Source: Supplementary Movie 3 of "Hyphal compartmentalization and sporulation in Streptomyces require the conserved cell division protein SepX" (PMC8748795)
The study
Streptomyces grows as branching filaments (hyphae) and has two kinds of division septa: cross-walls in growing hyphae and sporulation septa that lead to spores. Both depend on FtsZ, which assembles into Z-rings. The authors delete sepX, a gene for a predicted membrane protein of unknown function, and examine growth and division.

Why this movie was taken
It shows the sepX deletion mutant carrying FtsZ-YPet (strain MB180), for comparison with a wild-type movie of the same reporter. Left panel: FtsZ-YPet fluorescence, in white on black. Right panel: the same field in transmitted light (DIC). Spores were loaded into a microfluidic plate and fed rich medium, then spent medium to promote sporulation; imaging began about 8 h after germination. The printed clock runs from 0 to 820 min; the methods give 10-20 min between images, and the frame count fits 10 min. Scale bar 10 µm.

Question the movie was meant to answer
Where and when does FtsZ localize in hyphae lacking sepX, and what happens to the hyphae over time?

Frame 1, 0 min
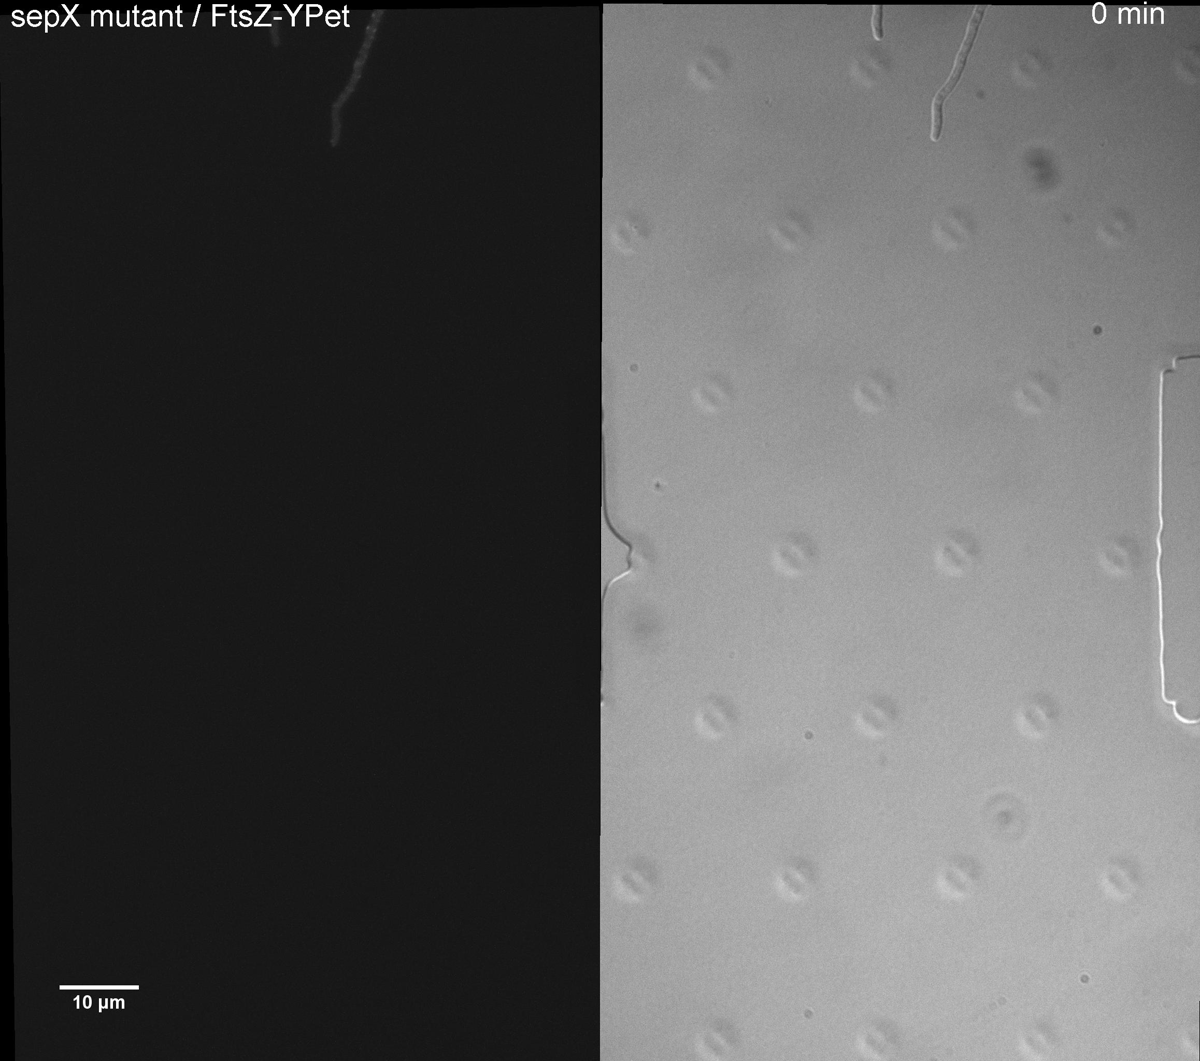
Streptomyces venezuelae grows as long, multi-genome hyphae that extend by inserting new wall at their tips, a process organised by the polar protein DivIVA. In these filaments FtsZ, a tubulin-like GTPase, has two jobs. During vegetative growth it forms occasional, widely spaced Z-rings that build cross-walls, which divide the hypha into compartments without separating it. At sporulation, FtsZ levels rise and ladders of regularly spaced rings form almost together, cutting the hypha into a chain of spores. Neither job is needed for growth itself, so Streptomyces can live without FtsZ. What the rings do need is help with assembly and anchoring at the membrane, and SepX, a predicted membrane protein, might contribute to this. The mutant tests whether FtsZ-YPet can still form rings of either kind without it, and what the hyphae do if it cannot.

At the start the mutant is in vegetative growth. Two hyphae reach into the field from its upper edge, the longer showing about 18 µm of smooth, unbranched filament with a rounded tip. FtsZ-YPet is weak and slightly mottled along it, with no clear transverse band, so FtsZ is present but apparently not in a stable ring. With so little hypha in view, one frame cannot show that cross-walls are missing.

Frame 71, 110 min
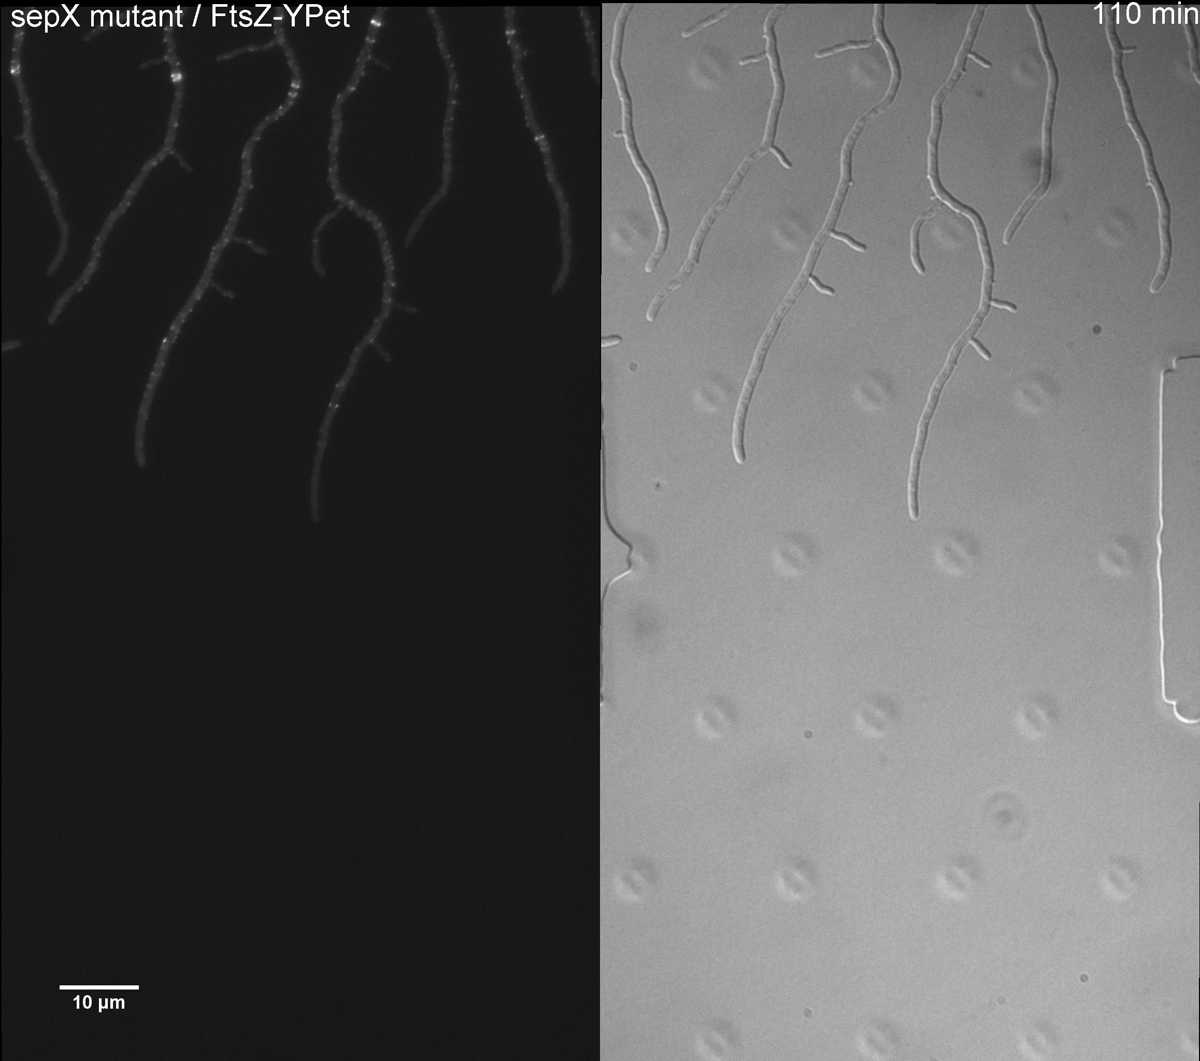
The mutant is in fast vegetative growth, so tip extension and branching do not depend on SepX. The leading hypha adds roughly 50 µm in 110 min, about 0.5 µm/min, and side branches emerge well behind the tips, the first as a small stub by 40 min. In other Streptomyces work, such branches arise where DivIVA sets up a new growth site in the lateral wall.

FtsZ-YPet is patchy along the older hyphae and weaker toward the tips. Some patches span the width, so FtsZ can still gather into ring-like structures without SepX, but it does not fix them in place. A bright band on the leading hypha wanders within a few micrometres at 30–60 min and breaks into patches by 70–80 min. The brighter bands that enter from older parts of three neighbouring trunks at 90–110 min last longer, but slide 2–3 µm toward the tip every 10 min. In the wild-type movie of the same reporter, patches condense into rings and most of these then stay within about 0.5 µm for over an hour, as expected of a ring held by its ingrowing cross-wall. The transmitted light shows no constriction, but cross-walls need not constrict the hypha.

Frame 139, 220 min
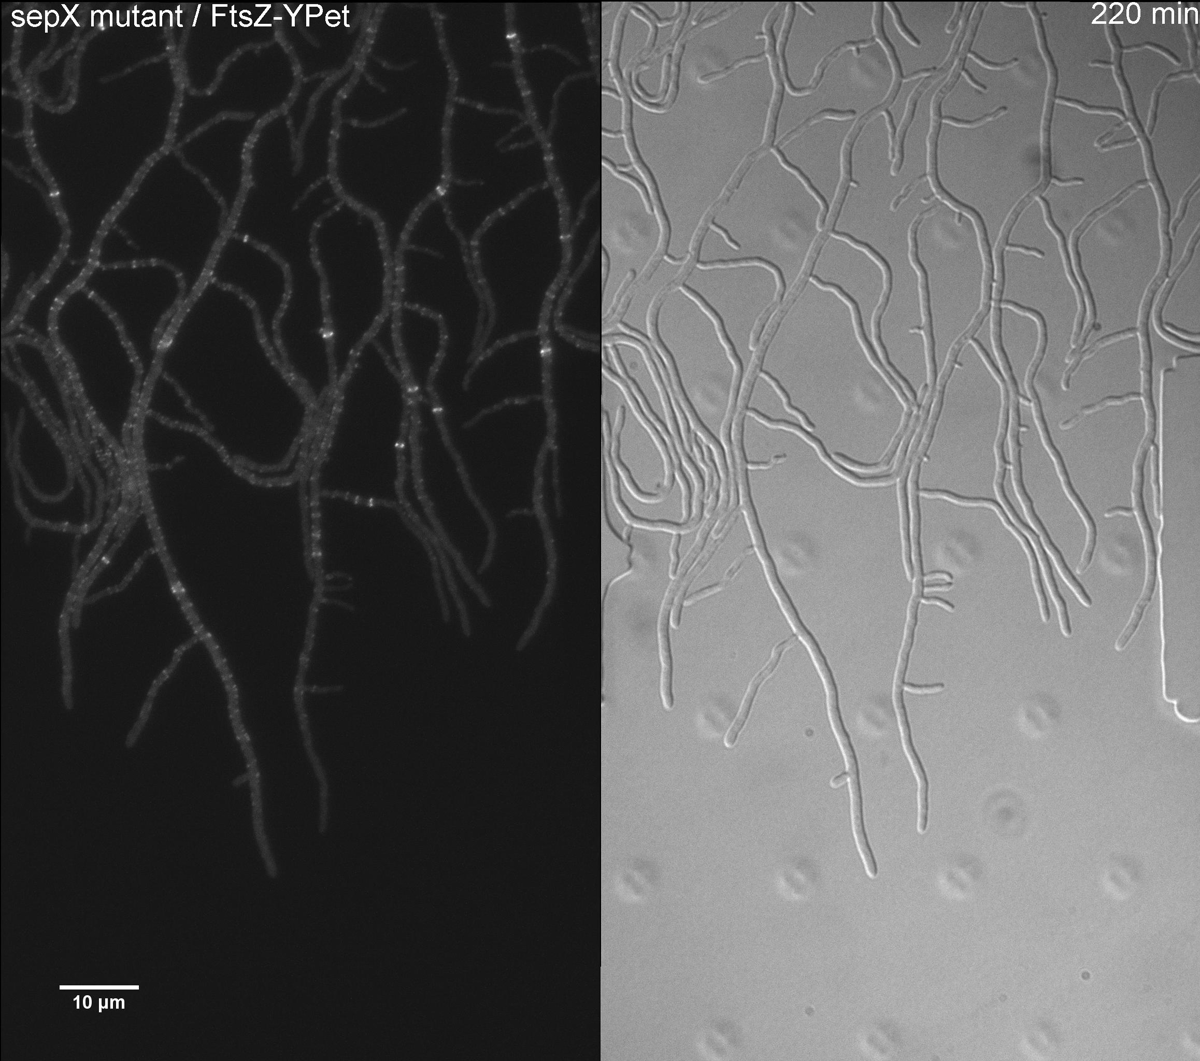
Without SepX, FtsZ can condense into bright bands, but many do not stay put. On at least four trunk hyphae a band travels toward the tip at roughly 0.15–0.35 µm/min, passing side-branch bases that stay fixed, so FtsZ moves relative to the wall. Several keep moving for about 100 min and cover 30–45 µm, so the polymers are long-lived even though they are not anchored. A ring building a cross-wall should be held by its ingrowing septum, so these bands are probably not dividing the hypha. Weak anchoring could let them drift with tipward flow of cytoplasm, or the polymers could gain subunits in front and lose them behind.

Not all bands move: one at a branch base holds its position from 180 to 220 min, so occasional stable rings, and perhaps cross-walls, remain possible. Growth continues, with leading tips adding about 40–57 µm and branches lengthening into a network; one neighbour overtakes the first leader at about 180 min and is the leading hypha from here. Fainter bands and patches now extend through the network, without sporulation ladders or visible constriction.

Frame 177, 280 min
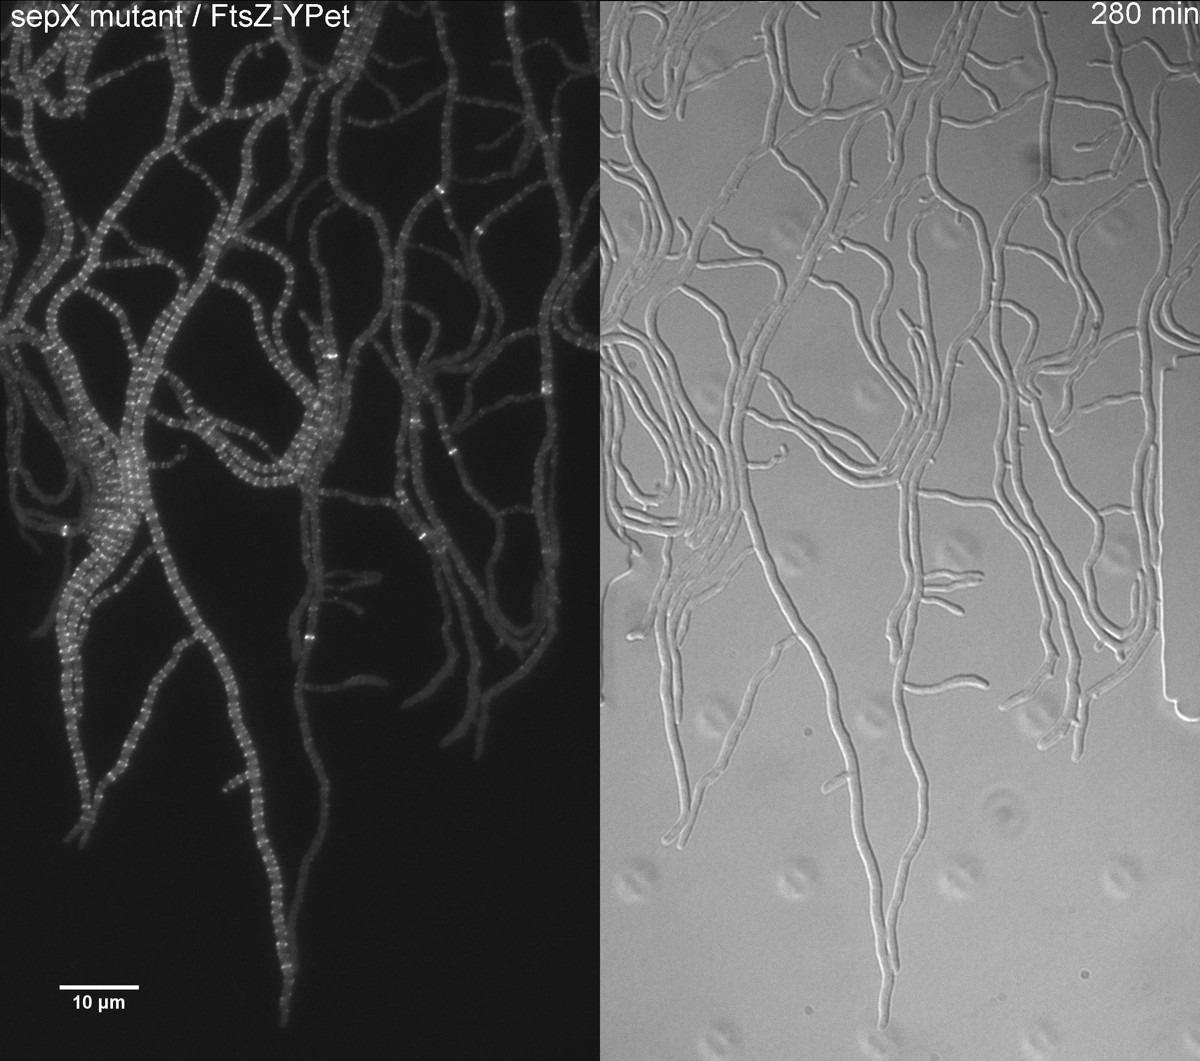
The mutant has begun sporulation: SepX is not needed to assemble ladders of FtsZ rings. In the trunk of the leading hypha and the hyphae and branches around it, FtsZ-YPet rises and scattered patches become closely spaced bands, visible by 240–250 min and sharpening until 280 min. They develop nearly together along tens of micrometres, probably because the developmental programme has raised FtsZ enough for rings to form throughout. The bands are not yet settled: the pattern at 280 min does not match that at 250 min, so polymers still shift, merge or re-form.

Neighbouring hyphae stay dim and still carry isolated bands, so shared medium alone does not set the timing. Trunks and side branches switch together, perhaps because too few cross-walls separate their cytoplasm. A S. venezuelae mutant with few cross-walls, lacking SepH, also forms ladders through unsegmented, branching hyphae [PMC7968930], but here this remains a guess. On a dim hypha one band creeps about 4 µm tipward in 40 min, while the one at the branch base has now stayed put for 100 min.

The leading tip still advances, slowing to roughly 0.2–0.3 µm/min as the ladder approaches it. Transmitted light shows no constriction, so whether these rings build septa is open.

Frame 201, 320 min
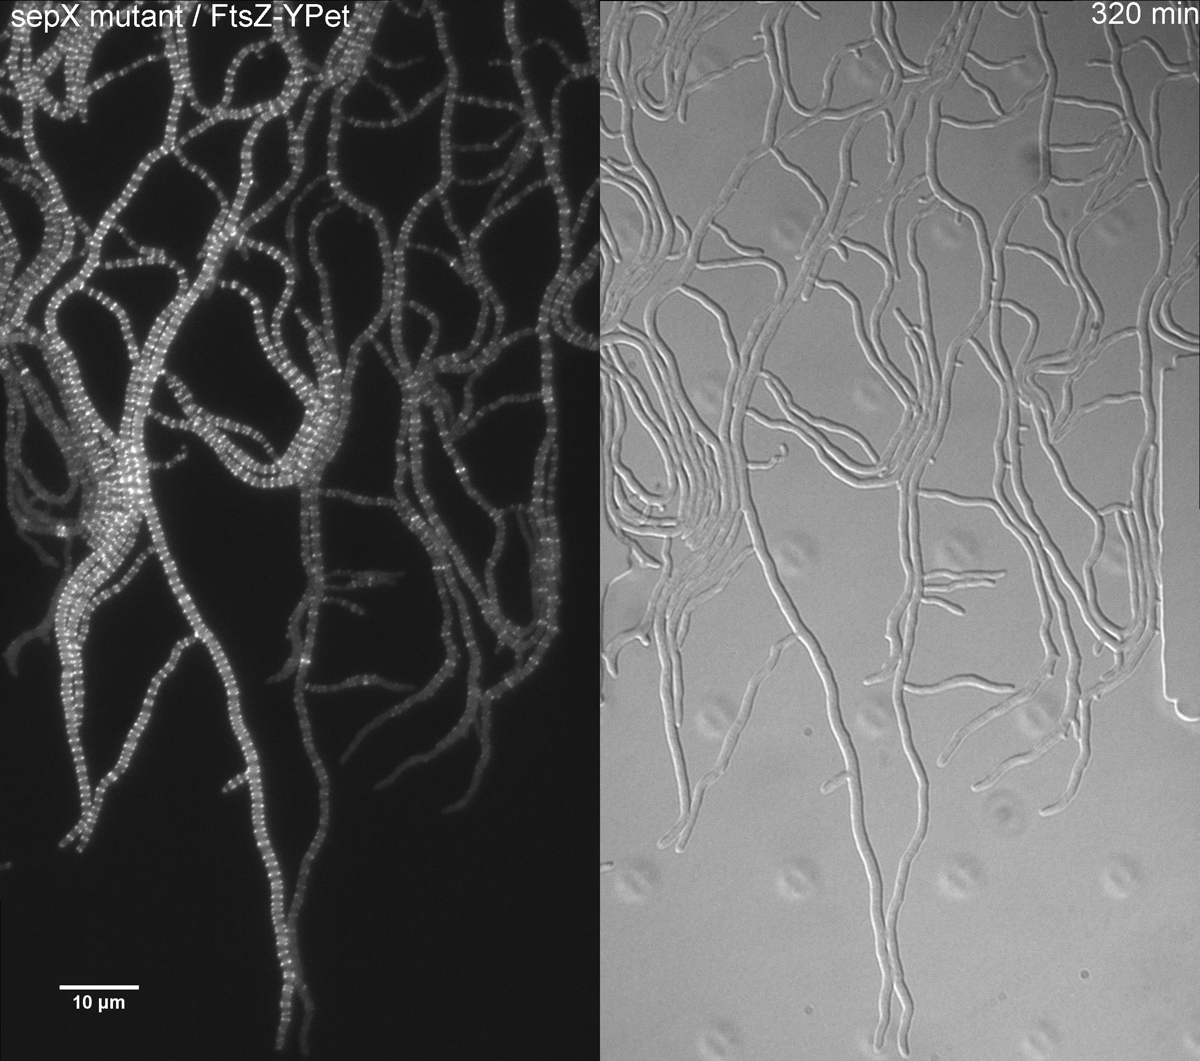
The hyphae that stayed dim now follow the same programme, so they were late rather than unable to sporulate. FtsZ-YPet rises along their trunks and many of their branches, and closely spaced bands emerge from the mottled background, clearest at 310–320 min. This is roughly an hour after the first hyphae, whose ladders keep brightening.

Growth ends hypha by hypha. The leading tip adds only about 3 µm, nearly all before 300 min, as bands fill the trunk almost to its end. Its late neighbour and other late tips still gain about 10–13 µm. Local developmental state probably sets this arrest, since all share the same medium.

Some isolated vegetative bands fade as ladders form around them, including the fixed one at the branch base, perhaps because their subunits join the new rings. Another, on the leading hypha's late neighbour, stays bright and creeps about 3 µm more, slower than earlier. Band movement and hyphal growth therefore wane together, which fits bands carried by tipward flow but does not prove it. Transmitted light still shows smooth walls, even where ladders are 70–80 min old; constriction may simply come later, so ring function remains untested.

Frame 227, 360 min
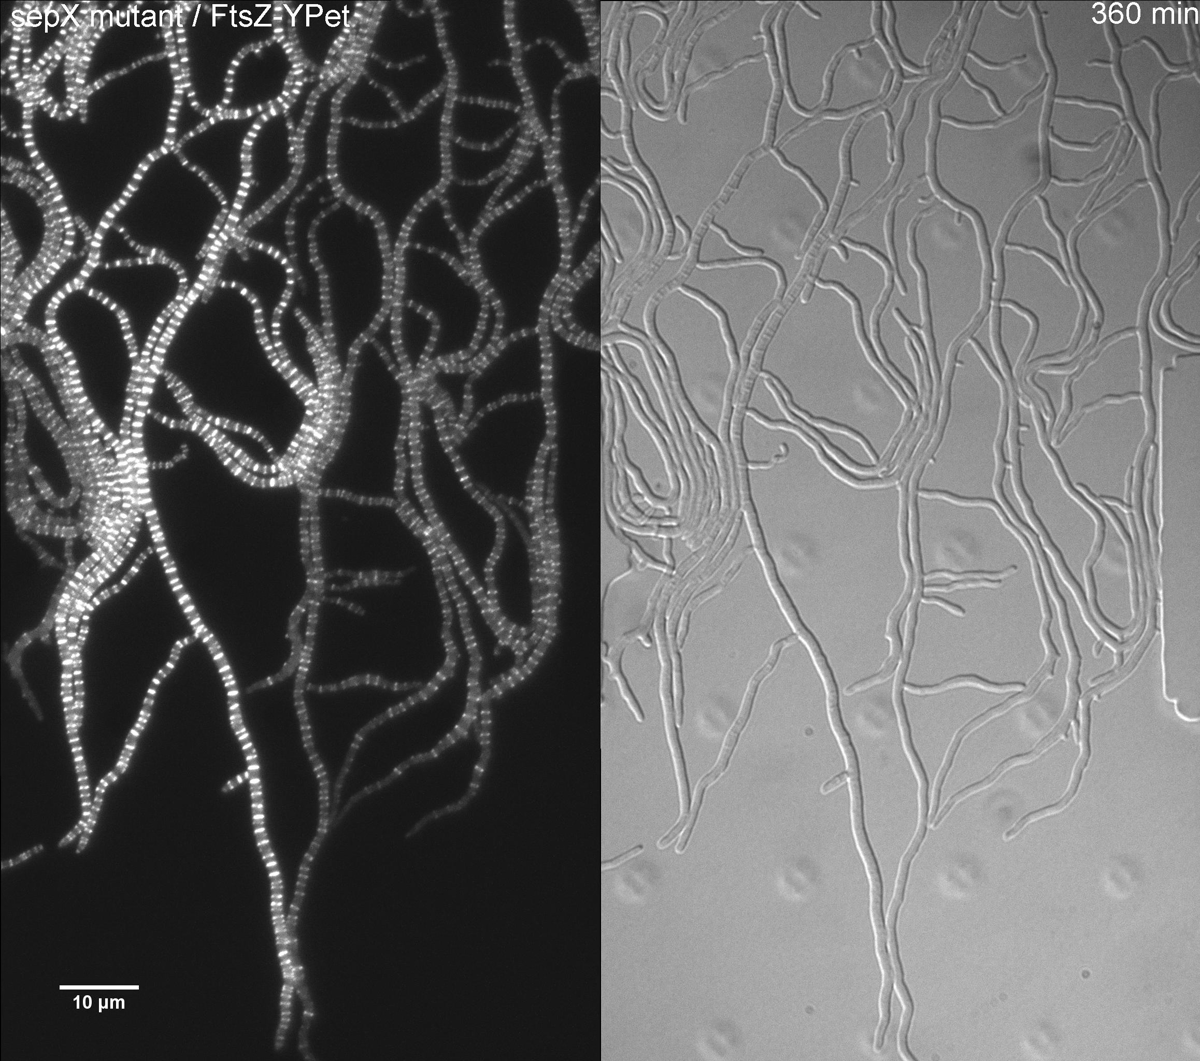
The older ladders now look settled and may be starting division work. Along the earliest-switching trunk and nearby hyphae, FtsZ-YPet bands become much brighter and thicker, while signal between them rises only slightly. Their number hardly changes and each band now holds its place from 320 to 360 min, so FtsZ is being added to established rings rather than regrouped into fewer. This contrasts with the drifting vegetative bands: without SepX, sporulation rings can still become fixed. Spacing averages about 1.2 µm but is uneven, and some bands remain paired.

In the upper part of the same trunk, transmitted light now shows faint transverse lines, clearest at 360 min, more than 100 min after ladders appeared. These are probably ingrowing septa, which would mean that rings formed without SepX can recruit wall synthesis, and septa would also hold the rings in place. The hyphal outline is not yet pinched, and lines do not prove the septa have closed.

The leading tip has stopped. The late hyphae run the same sequence behind it: their rings sharpen but stay dimmer, and several tips still gain several micrometres. Growth arrest and ring maturation therefore remain coupled within each hypha, though this does not show that one causes the other.

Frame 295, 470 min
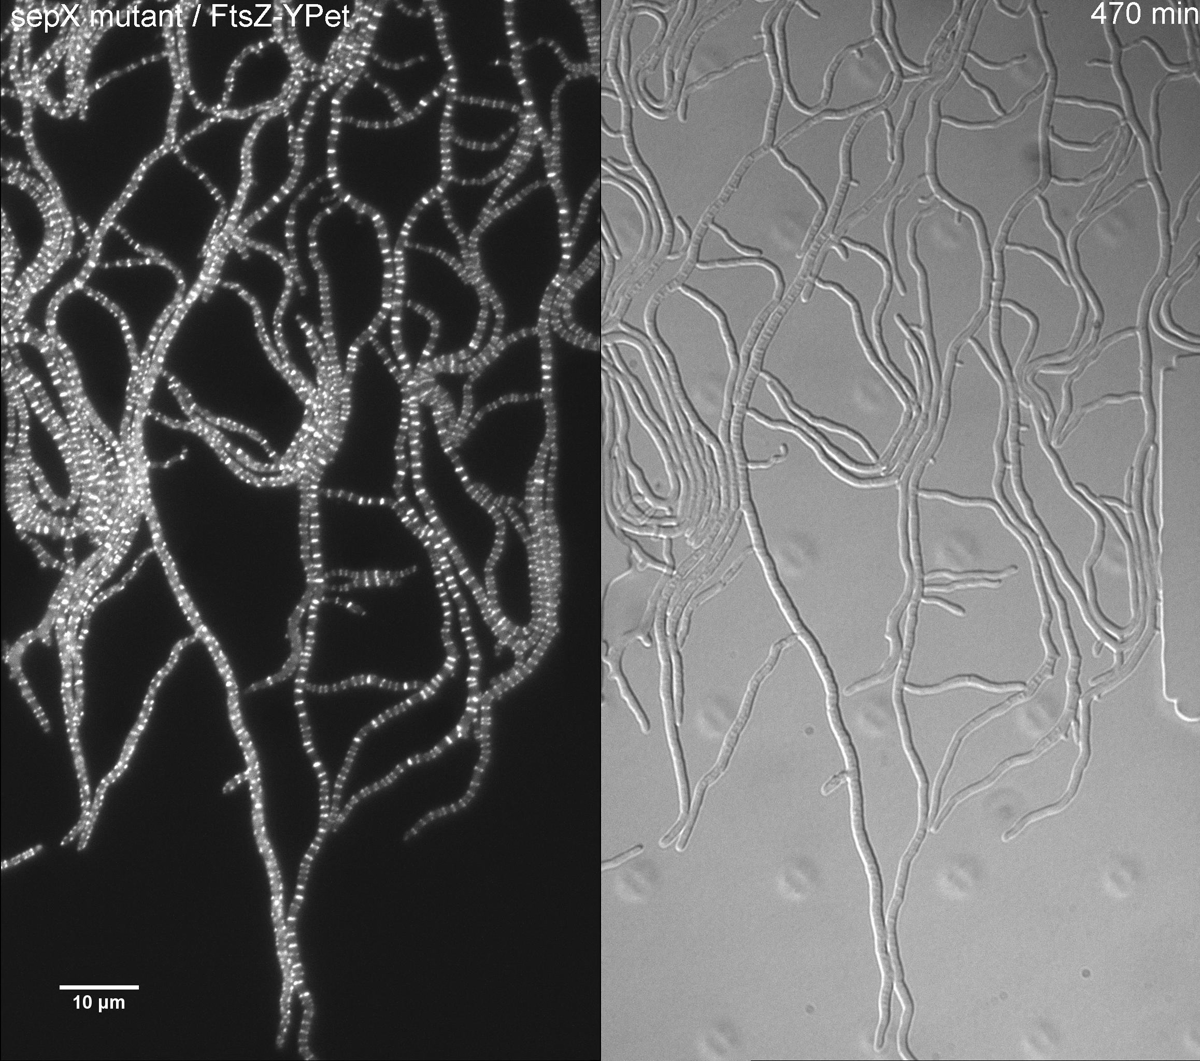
The earliest-sporulating hyphae now appear to be closing their septa. Their FtsZ-YPet bars stay bright and full-width until about 390 min. From 410 min they shorten and break up, and by 470 min many are small spots narrower than the hypha, while the diffuse signal between them stays about level. This is what a Z-ring would look like as it shrinks with the inner edge of an ingrowing septum. Rings collapsing without finishing division could look similar, but the transverse lines in the upper trunk are now more distinct, which favours ingrowth. The side walls still show no clear pinching, so spore separation is not yet visible.

The late hyphae are at the preceding stage, and here the ladder does become sparser. Between about 410 and 470 min some faint bands sharpen into bright, full-width bars while others fade; the background between them darkens and the mean spacing widens from about 1.1 to 1.5 µm. Stronger rings probably take subunits from weaker ones, or are stabilised unequally without SepX. Fewer rings would mean fewer, longer compartments. Growth has almost stopped throughout.

